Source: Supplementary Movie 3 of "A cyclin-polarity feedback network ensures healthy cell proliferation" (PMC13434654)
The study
The authors work with budding yeast (Saccharomyces cerevisiae) and ask how cell polarity and cell cycle progression are coordinated. They use a mutant, bem1lip cdc24lip, with charge-swap point mutations in the membrane-lipid binding sites of Bem1 (a scaffold) and Cdc24 (the activator of the polarity GTPase Cdc42).

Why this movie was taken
To follow a nuclear cell cycle marker in living, unsynchronised cells. Panel A (left) is wild type; panel B (right) is bem1lip cdc24lip. Green is Whi5-sfGFP, a repressor of G1 cyclin genes whose location in the cell depends on G1 cyclin-Cdk1 activity. Magenta is Pus1-mRuby2, marking the nucleoplasm. White is overlap of the two. Fluorescence images are maximum-intensity projected z-stacks, shown over a grey transmitted-light image of the cells. The clock is hours:minutes, from 0:00 to 2:00 in 41 frames (about 3 min apart if evenly spaced); 0:00 is anaphase onset in the previous cell cycle. Scale bar 5 µm.

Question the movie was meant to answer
Where is Whi5 relative to the nucleus over time, and does its timing differ between wild-type and mutant cells?

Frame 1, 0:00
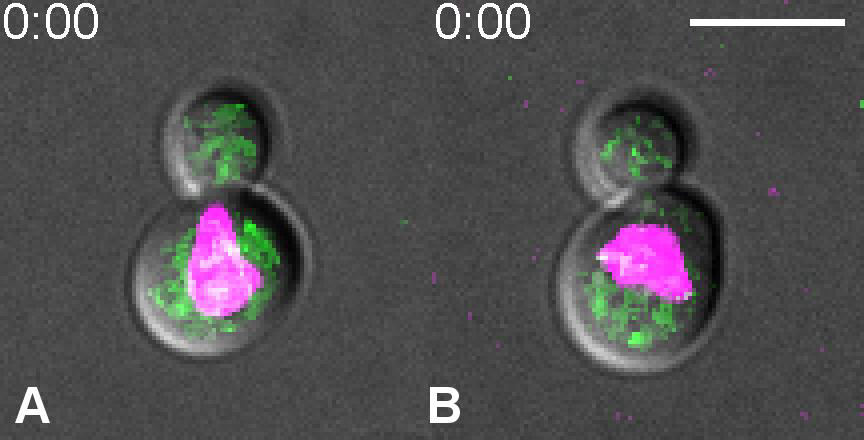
Each panel shows a budding yeast mother joined to a large bud at anaphase onset, when Cdk1 activity is still high enough to keep Whi5 out of the nucleus. Accordingly, Whi5 lies in patches through the cytoplasm of both mother and bud in wild type and mutant alike. The few spots overlapping the nucleus may be cytoplasmic Whi5 above or below it, because the z-stack is projected.

Pus1 marks a single, undivided nucleus, still in the mother in each cell. The wild-type nucleus tapers to a point at the bud neck, as expected if the spindle is starting to push it through; the mutant nucleus is broader and irregular, lying just below the neck.

From other work, falling Cdk1 activity and Cdc14 phosphatase at mitotic exit let dephosphorylated Whi5 enter the nuclei, where it represses SBF-driven G1 cyclin genes. G1 cyclin-Cdk1 then phosphorylates Whi5, which is exported as cells commit to a new cycle at Start. G1 Cdk1 also promotes polarity: Bem1 and Cdc24 build the active Cdc42 patch that places the next bud. The mutations probably weaken the membrane anchoring of both proteins. The movie asks whether this alters how long Whi5 stays nuclear.

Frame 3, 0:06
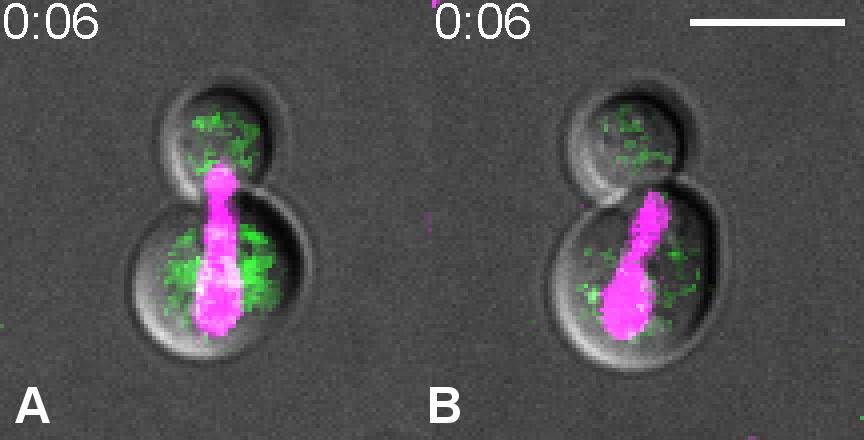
Both cells are elongating the anaphase spindle inside an intact nucleus: yeast mitosis is closed, so Pus1 stays enclosed while the nucleus is stretched. The wild-type nucleus pushed a small knob through the bud neck by 0:03 and now runs as a rod from deep in the mother into the base of the bud. The mutant nucleus first drew to a point toward the neck, then between 0:03 and 0:06 became a long two-lobed body, its leading tip at the neck but not yet clearly in the bud. Spindle midzone motors, with dynein pulling from the bud cortex, probably drive this. The mutant's lag of a few minutes could be ordinary cell-to-cell variation or coarse alignment of time zero.

Whi5 remains cytoplasmic in both, so Cdk1 has probably not yet fallen enough to allow import. Whi5 looks fainter in the mutant mother, but without a matching nuclear gain this is not evidence of entry.

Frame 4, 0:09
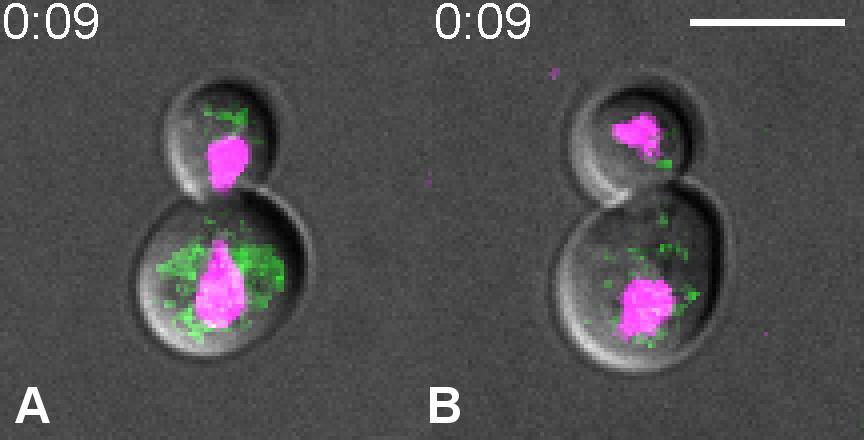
Both cells have now split their nucleoplasm between mother and bud. Pus1 forms two separate masses in each, although a nuclear bridge too thin to hold much Pus1 could still join them. The wild-type mother nucleus tapers toward the neck and its partner sits just inside the bud, as if the connection has only just thinned or broken. The mutant went from a nuclear tip at the neck to a nucleus well inside the bud, with the mother's nucleus drawn back toward the far end. It has therefore caught up, so its earlier lag is not a sustained anaphase delay.

From other work, delivery of a spindle pole into the bud helps activate the mitotic exit network, which releases Cdc14 and lowers Cdk1 activity. That switch is not yet evident here: Whi5 still surrounds the wild-type mother nucleus. Cytoplasmic Whi5 has faded in both buds, and a few pale spots overlap the mutant mother nucleus, but no nucleus shows clear Whi5 accumulation.

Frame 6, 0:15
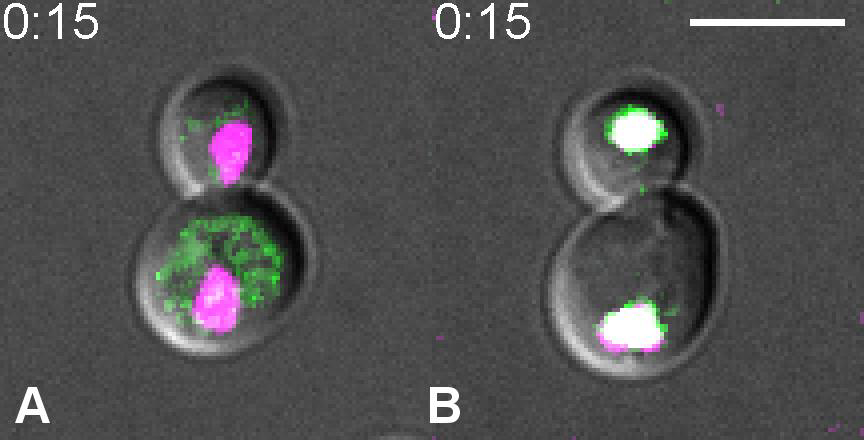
The mutant has flipped its Whi5 switch. Between 0:09 and 0:12, Whi5 went from scattered in the cytoplasm to concentrated in both nuclei, leaving little outside, and it is still there at 0:15. A change this fast fits import of existing Whi5 rather than new synthesis: Cdk1 activity has probably fallen and Cdc14 stripped Whi5's phosphates, exposing its import signal. Mother and bud switched within the same 3 min, as expected if one exit signal reaches both. Whi5 can now bind SBF and repress G1 cyclin genes.

The wild-type cell has not switched. Whi5 still fills the mother's cytoplasm around the nucleus, and faint Whi5 remains in the bud. Its nuclei also lie closer together, the bud's still near the neck, while the mutant's have moved to the far ends; wild type may simply be at an earlier spindle stage. One cell of each cannot show that the mutation speeds mitotic exit. The mutant's nuclear period, however, has started first.

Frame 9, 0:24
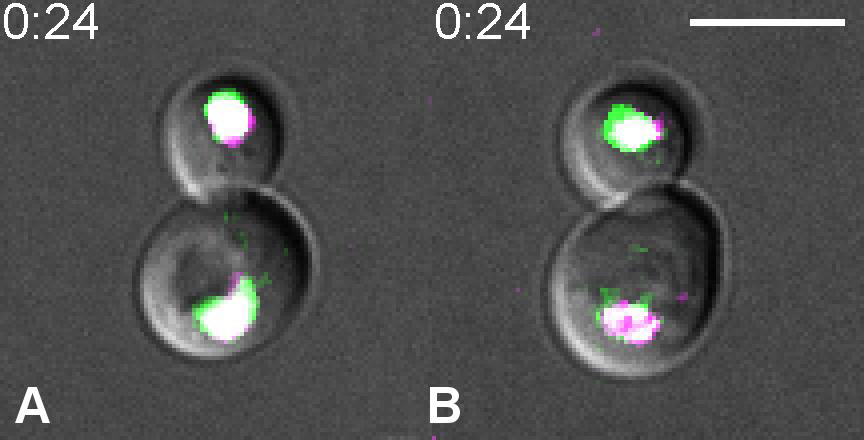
The wild-type cell has now flipped the same switch, about 6 min after the mutant. Between 0:15 and 0:18 Whi5 entered the mother and bud nuclei together. The mother kept some cytoplasmic Whi5 at 0:18, almost all of it gone by 0:21, so import took a few minutes to drain her larger pool. Over the same step the bud nucleus left the neck, then rounded up deeper in the bud. This supports the earlier idea that wild type was at an earlier spindle stage, with Whi5 entry tied to mitotic exit in both strains.

The mutant's two nuclei are starting to differ. The bud's still holds strong Whi5. The mother's held hers almost steady from 0:12 to 0:21, then lost roughly a quarter of the displayed signal by 0:24, leaving patchy overlap with Pus1. Little Whi5 has reappeared in her cytoplasm, so this is only a possible start of export. If it continues, G1 Cdk1 is probably rising in the mother first; in other work, mothers typically pass Start before their smaller daughters (PMC2756959).

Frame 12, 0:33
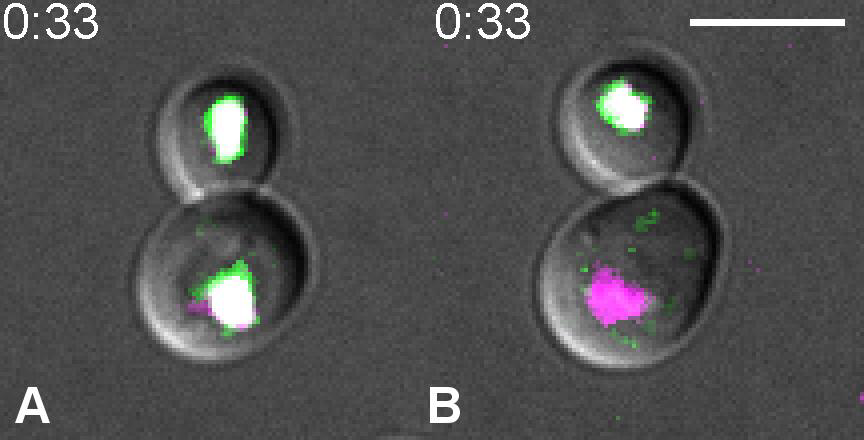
The mutant mother has exported her Whi5 and has probably passed Start, confirming the decline suspected at 0:24. By 0:27 only pale Whi5 traces overlapped Pus1, and by 0:30 her nucleus was almost clear. Faint Whi5 specks then appeared through her cytoplasm, fitting export into a much larger volume, although dilution to near the display threshold means some loss of Whi5 cannot be excluded. From other work, rising G1 cyclin-Cdk1 drives this step, and exporting about half of Whi5 marks commitment. No new bud is visible yet.

Her daughter still keeps Whi5 nuclear, so the two now behave as separate G1 compartments, probably because the smaller daughter has lower G1 Cdk1 activity relative to Whi5.

Both wild-type nuclei remain Whi5-rich, so G1 repression continues there. The wild-type mother has held Whi5 for about 15 min, by which time the mutant mother had lost most of hers. Her nuclear period is thus already longer, but this compares only one mother per strain.

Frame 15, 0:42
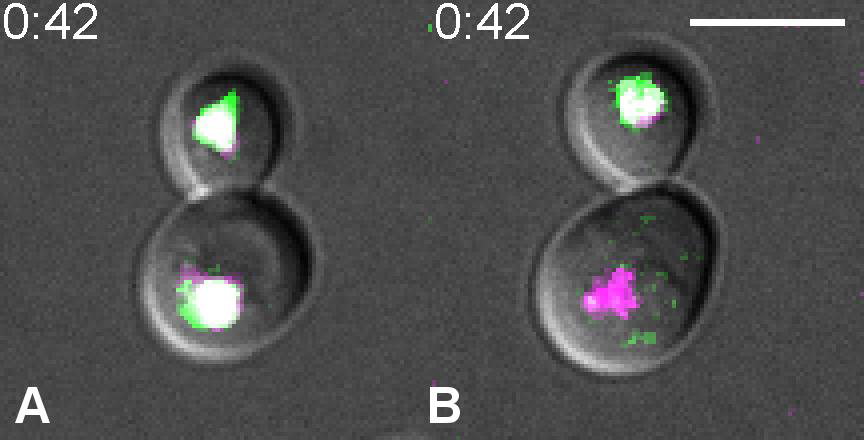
The two strains hold opposite states in their mothers, with no new switch over these 9 min. The mutant mother has kept her nucleus free of Whi5 since about 0:30, while faint specks persist in her cytoplasm. Such sustained exclusion argues against a brief fluctuation and fits a latched Start; in other work, the G1 cyclins Cln1 and Cln2 drive their own transcription and keep Whi5 phosphorylated. The lingering specks also favour export over wholesale destruction of Whi5.

She still shows no bud. Polarisation and bud growth normally take time after Start, so this is not yet evidence that weakened Bem1 and Cdc24 anchoring delays budding.

Her daughter remains Whi5-rich; its slightly patchier signal at 0:42 is too small a change to call export. Both wild-type nuclei also retain strong Whi5, so G1 cyclin-Cdk1 has probably not reached the export threshold. The wild-type mother's nuclear period is now about 24 min, against roughly 15 in the mutant mother, widening the difference in this single pair.

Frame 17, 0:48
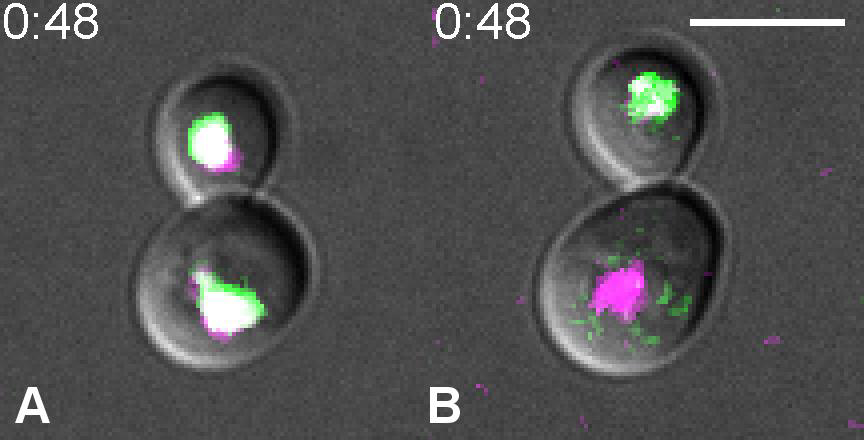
Neither strain switches state in these 6 min. Both wild-type nuclei stay packed with Whi5, so G1 cyclin-Cdk1 probably remains below the export threshold. The wild-type mother has now held Whi5 for about 30 min, roughly twice the mutant mother's nuclear period. Her nucleus does change shape, extending a short lobe along what looks like the vacuole's edge. Whi5 and Pus1 both fill the lobe by 0:48, so this is the nucleus deforming, perhaps against the vacuole, rather than Whi5 leaking out.

The mutant daughter also remains in her Whi5-nuclear state. Overlap with Pus1 thins from 0:42 to 0:48, but Whi5 stays compact and little appears in her cytoplasm. Weaker Pus1 signal probably explains most of this, although slight Whi5 loss is possible.

Her mother's nucleus stays clear of Whi5, with somewhat more specks around it at 0:48, consistent with continued exclusion. About 18 min after export, she still has no visible bud.

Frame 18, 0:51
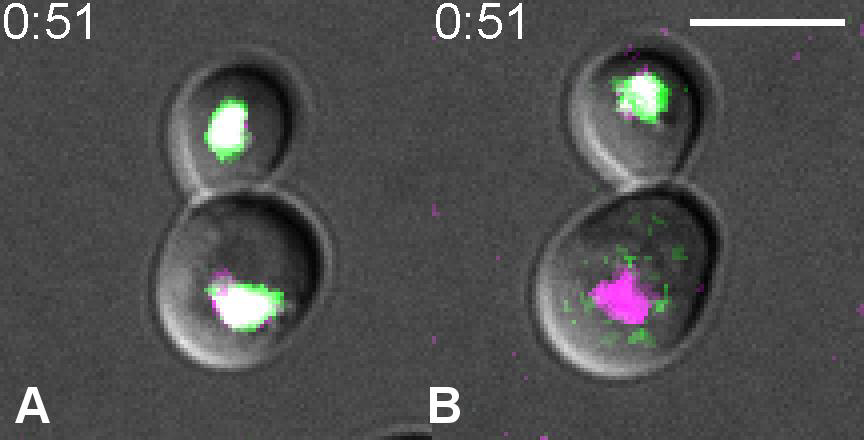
Neither strain switches state in these 3 min, so both wild-type cells remain in Whi5-repressed G1 while the mutant mother stays beyond her export step. Whi5 still fills both wild-type nuclei with no cytoplasmic gain, which takes the wild-type mother's nuclear period to about 33 min. The lobe on her nucleus has shortened to a stub in which Pus1 is seen with only weak Whi5. The nuclear envelope is therefore probably still flexing rather than growing a lasting extension, and so small a dim patch is not evidence of export.

In the mutant daughter, overlap of Whi5 with Pus1 has recovered. This supports the earlier reading that the thinning at 0:48 was mostly fluctuating Pus1 signal, and she is still holding Whi5 in her nucleus. Her mother's nucleus remains clear, with Whi5 specks scattered around it, and she shows no bud about 21 min after export.

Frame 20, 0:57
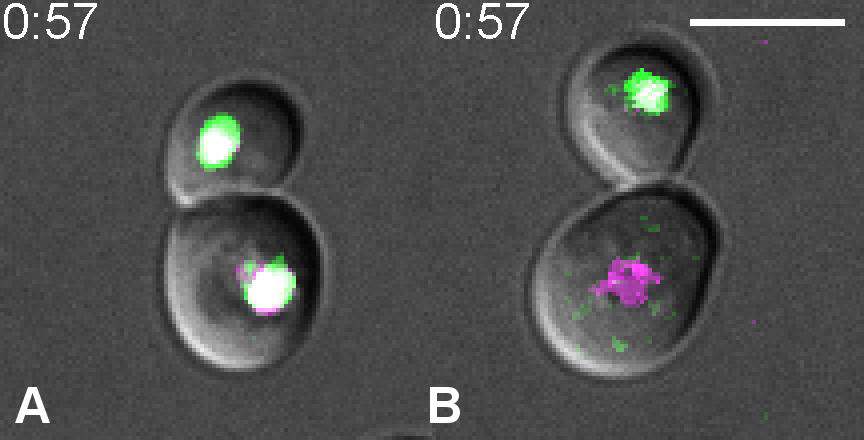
The wild-type mother and daughter remain in Whi5-repressed G1, but they appear to be shifting against each other. Between 0:51 and 0:57 the daughter settles closer to her mother along a broader, flatter boundary, with a notch at one side. From other work, daughter-made enzymes digest the septum after cytokinesis, so the join may be loosening; the pair tilting in the imaging plane could look similar. The mutant pair shows no such shift.

The wild-type mother's nucleus rounds up and moves toward her side between 0:54 and 0:57, keeping a small dim stub. Whi5 moves with it without spreading into the cytoplasm, supporting nuclear flexing rather than export. Her nuclear period is now about 39 min.

The mutant daughter has kept Whi5 nuclear for about 45 min, so the mutations do not shorten this state in every cell. Her mother's nucleus stays clear, and the dwindling and return of faint specks is probably flicker near the display threshold. She still has no visible bud, about 27 min after export.

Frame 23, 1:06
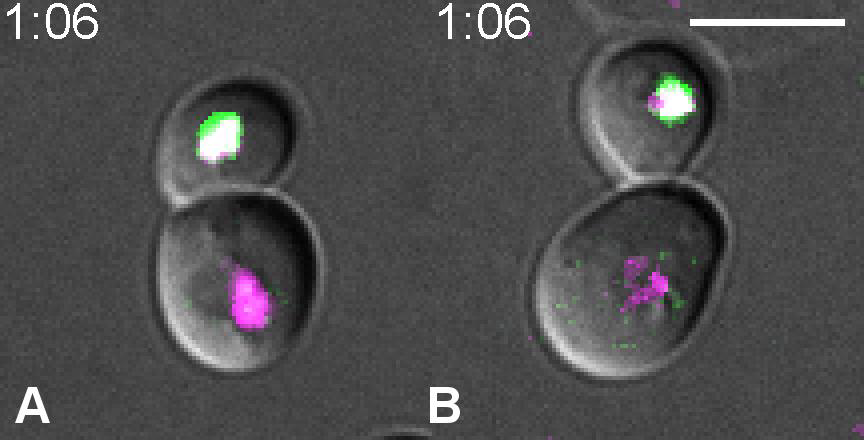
The wild-type mother has now exported her Whi5, so she has probably passed Start. Her nucleus was still packed with Whi5 at 1:00, kept only a core at 1:03, and was clear by 1:06. Pus1 stayed strong there, so the nucleus did not simply leave focus. Only a few faint specks appear around it, fitting dilution into the cytoplasm. Once begun, loss took about 6 min, much as in the mutant mother, where most Whi5 went between 0:21 and 0:27. The export step thus looks similarly sharp in both, as expected if Cln1 and Cln2 feedback completes it; what differs is when it starts.

Her nuclear period was about 45 min, against about 15 in the mutant mother. In other work, mothers usually hold nuclear Whi5 only briefly after division (PMC2756959), so her long wait may be as unusual as the mutant's short one. The mutant mother's outline is also roughly 10 to 15 per cent larger in area at her export, and size itself can advance Start, so the mutation need not explain the difference.

Both daughters keep Whi5 nuclear, so mothers lead in both strains. The mutant mother remains unbudded about 36 min after export, making a gap between Start and budding more plausible; the wild-type mother now provides the comparison.

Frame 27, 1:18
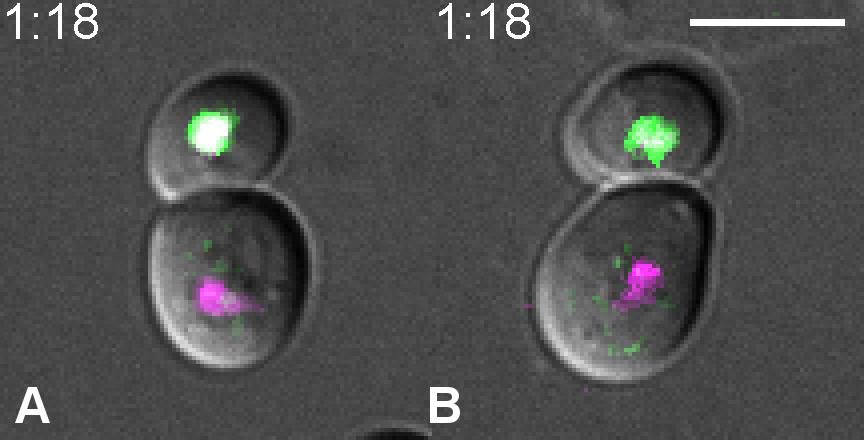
The mutant daughter has abruptly re-seated herself against her mother, probably because the septum between them has been digested far enough to give way. Through 1:15 she stayed pear-shaped, narrowing to the old neck; by 1:18 she is broader and flatter against her mother, the boundary widening from about 3.4 to 4.3 µm, and her nucleus lies nearer it. A change within 3 min is too fast for growth, so it is probably hinging or tilting, like the wild-type pair's shift around 0:57 but more sudden. The edge of an out-of-focus neighbour has lain against her free side since about 1:06, so a push from it could have helped.

Her Whi5 moves with the nucleus and stays compact. Its weaker overlap with Pus1, without cytoplasmic gain, again looks like dimmer Pus1 rather than export. Both daughters thus remain in Whi5-nuclear G1 after an hour or more.

The wild-type mother keeps Whi5 out of her nucleus, which has shifted across the cell, with faint specks outside; her export is therefore sustained. Neither mother has a clear bud, about 12 min after export in wild type but 48 in the mutant, so the mutant's gap is lengthening.

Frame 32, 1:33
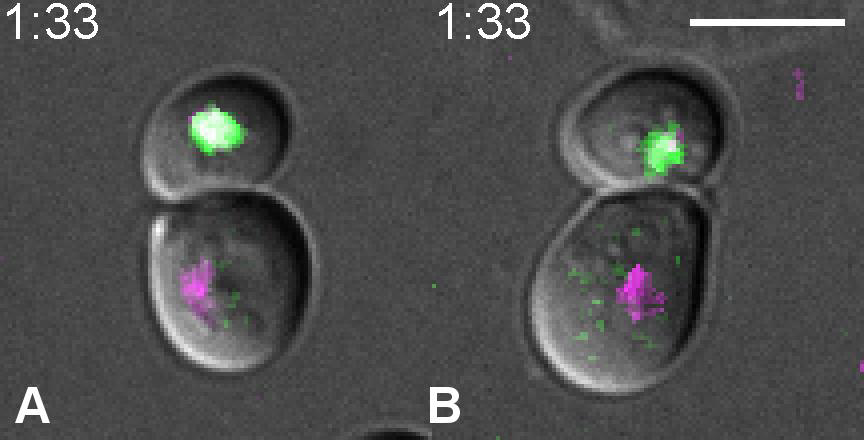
The wild-type mother may be starting her next bud, about 24 to 27 min after Whi5 export. A small bright shoulder sharpens beside her old neck at 1:30 and 1:33. From other work, haploid cells choose this site because landmarks left at the previous neck recruit the Cdc42 machinery (PMC10617600). There is no clear protrusion yet, so further loosening of the daughter could also explain it. Her nucleus swung from the far end to this side by 1:24 and stayed there, still clear of Whi5, but nuclei wander in G1, so this is only suggestive of orientation toward a bud site.

The mutant mother also keeps Whi5 out, with specks scattered through her cytoplasm, yet she has no clear bud about 63 min after export. Since about 1:24 a tiny dark patch, well under 1 µm, has sat in the notch beside her old neck. It could be the gap left when the daughter re-seated, or a bud just starting beneath the daughter's edge. She is probably still growing slightly, so her delay is not a halt in growth; a slowly assembled Cdc42 patch, from weak Bem1 and Cdc24 anchoring, would fit.

Both daughters still hold Whi5 in their nuclei.

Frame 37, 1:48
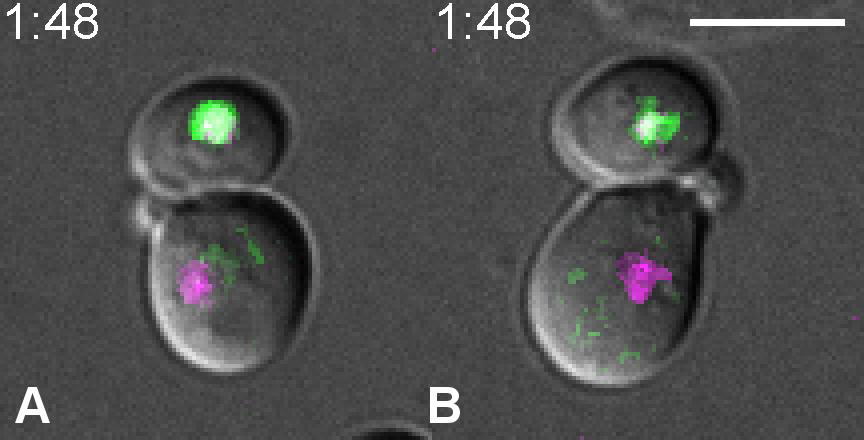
Both mothers are now budding beside the old neck, the site expected of haploids. In wild type, the bright shoulder becomes a distinct knob by 1:42 and pushes out steadily to about 0.6 µm by 1:48, supporting the earlier suspicion of a bud. That is about 36 min after Whi5 export.

The mutant's small dark patch in the notch widens by 1:42 into a slight bulge, then a rounded protrusion about 1 µm long by 1:45 and 1.3 µm by 1:48. It probably belongs to the mother, because it sits on her flank and the adjoining daughter still holds Whi5 nuclear. Already larger than the wild-type bud, it probably began earlier, partly hidden by the daughter.

Her gap is thus up to about 75 min, or nearer 55 to 60 if the patch at 1:24 was already the bud; either way it is longer than wild type's. Weakened Bem1 and Cdc24 anchoring probably slows, without abolishing, assembly of an effective Cdc42 patch after Start, although this is one pair per strain. Both mothers keep Whi5 out of the nucleus.

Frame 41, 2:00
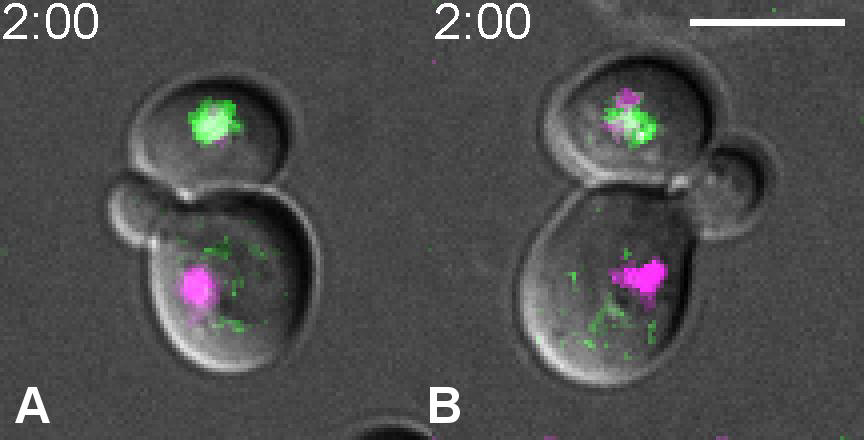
Both mothers have turned their new bud sites into growing buds, so the mutant Bem1 and Cdc24 can still sustain polarised growth once a site is established. The mutant's bud enlarges steadily to a round bud about 2.5 µm across, joined to the mother's flank. The wild-type bud also pushes out steadily, from about 0.6 µm at 1:48 to 1.3 µm at 2:00, where the notch beside the daughter sharpens and sets it off more clearly. The mutant's bud is therefore ahead in size although it came into view no earlier.

Both mothers keep Whi5 out of the nucleus, with no nuclear entry into either bud, so neither shows mitosis.

Both daughters remain in Whi5-nuclear G1, now for over 100 min, though their displayed Whi5 has thinned by roughly 40 to 50 per cent since 0:30; dilution by growth or bleaching could each do this, and it is too slow for export. At 2:00 some Pus1 lies beside the mutant daughter's Whi5, but one frame cannot establish export.

In this pair, the mutant mother released Whi5 about 36 min earlier than wild type, yet budded at a similar clock time. Whi5 export and budding are thus less tightly coupled in her, though one cell per strain cannot give the cause.

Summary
Whi5 moves between cytoplasm and nucleus according to Cdk1 activity. In other work, dephosphorylation at mitotic exit lets it enter the nucleus and repress G1 cyclin genes, and G1 cyclin-Cdk1 later drives its export at Start. At 0:00 Whi5 was cytoplasmic in both strains. The anaphase nuclei then stretched through the necks and divided by 0:09. Whi5 entered the mother and bud nuclei together, between 0:09 and 0:12 in the mutant and between 0:15 and 0:18 in wild type. The mutant mother held nuclear Whi5 until 0:21, lost most of it by 0:27 and was almost clear by 0:30. The wild-type mother held hers until 1:00 and cleared it by 1:06. Neither mother re-imported it. Both daughters enlarged but kept Whi5 nuclear to 2:00, with slowly fading signal. Despite their different export times, both mothers showed buds beside the old neck at about 1:42 to 1:45. The mutant Bem1 and Cdc24 therefore still support budding, apparently after a longer interval following Start.

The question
The movie answers the question partly. It shows Whi5's location clearly: cytoplasmic at 0:00, nuclear in all four cells by 0:18 to 0:21, then out of the mothers' nuclei by 0:30 (mutant) and 1:06 (wild type). The frame at 0:48 shows the contrast best, with Whi5 overlapping Pus1 in the wild-type mother but excluded from the mutant mother's nucleus. The mothers' nuclear periods were about 45 min and about 15 min. The 6 min difference in entry is small, and once export began it took about 6 min in both mothers. Nothing here suggests that the mutant mother passes Start late; her delay lies after Whi5 export. The daughters cannot be compared because neither clearly exported Whi5 by 2:00. With one pair per strain and a larger mutant mother, the movie cannot establish a strain-wide effect or its cause.

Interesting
First, the mutant mother's bud appeared up to about 75 min after export, against about 36 min in wild type. In other work the interval from Whi5 export to budding varies but hardly depends on cell size (PMC2756959), so her larger size is a poor explanation. Polarity assembly may lag behind Start: in the paper's companion movie of this mutant, the exocyst marker Sec3 makes two failed clusters before one yields a bud. I am moderately sure of the longer gap, but a small patch in the notch from 1:24 may have been an early bud partly hidden by the daughter. Imaging active Cdc42 and septins alongside Whi5 in many cells would test this.

Second, the wild-type mother kept Whi5 nuclear for about 45 min, whereas mothers in other work usually release it soon after division (PMC2756959). She started smaller than the mutant mother and enlarged before export, so she may have needed to grow first. The contrast may then reflect her size rather than the mutation. My confidence is low. Quantified Whi5 traces in size-matched mothers of both strains would help.

Third, the mutant daughter kept Whi5 nuclear for over 100 min while growing, although her mother exported it early. Mother–daughter asymmetry thus survived in this pair; whether size or daughter-specific regulation explains it is a guess. Longer movies measuring size and Whi5 concentration, with and without Ace2, could separate these.

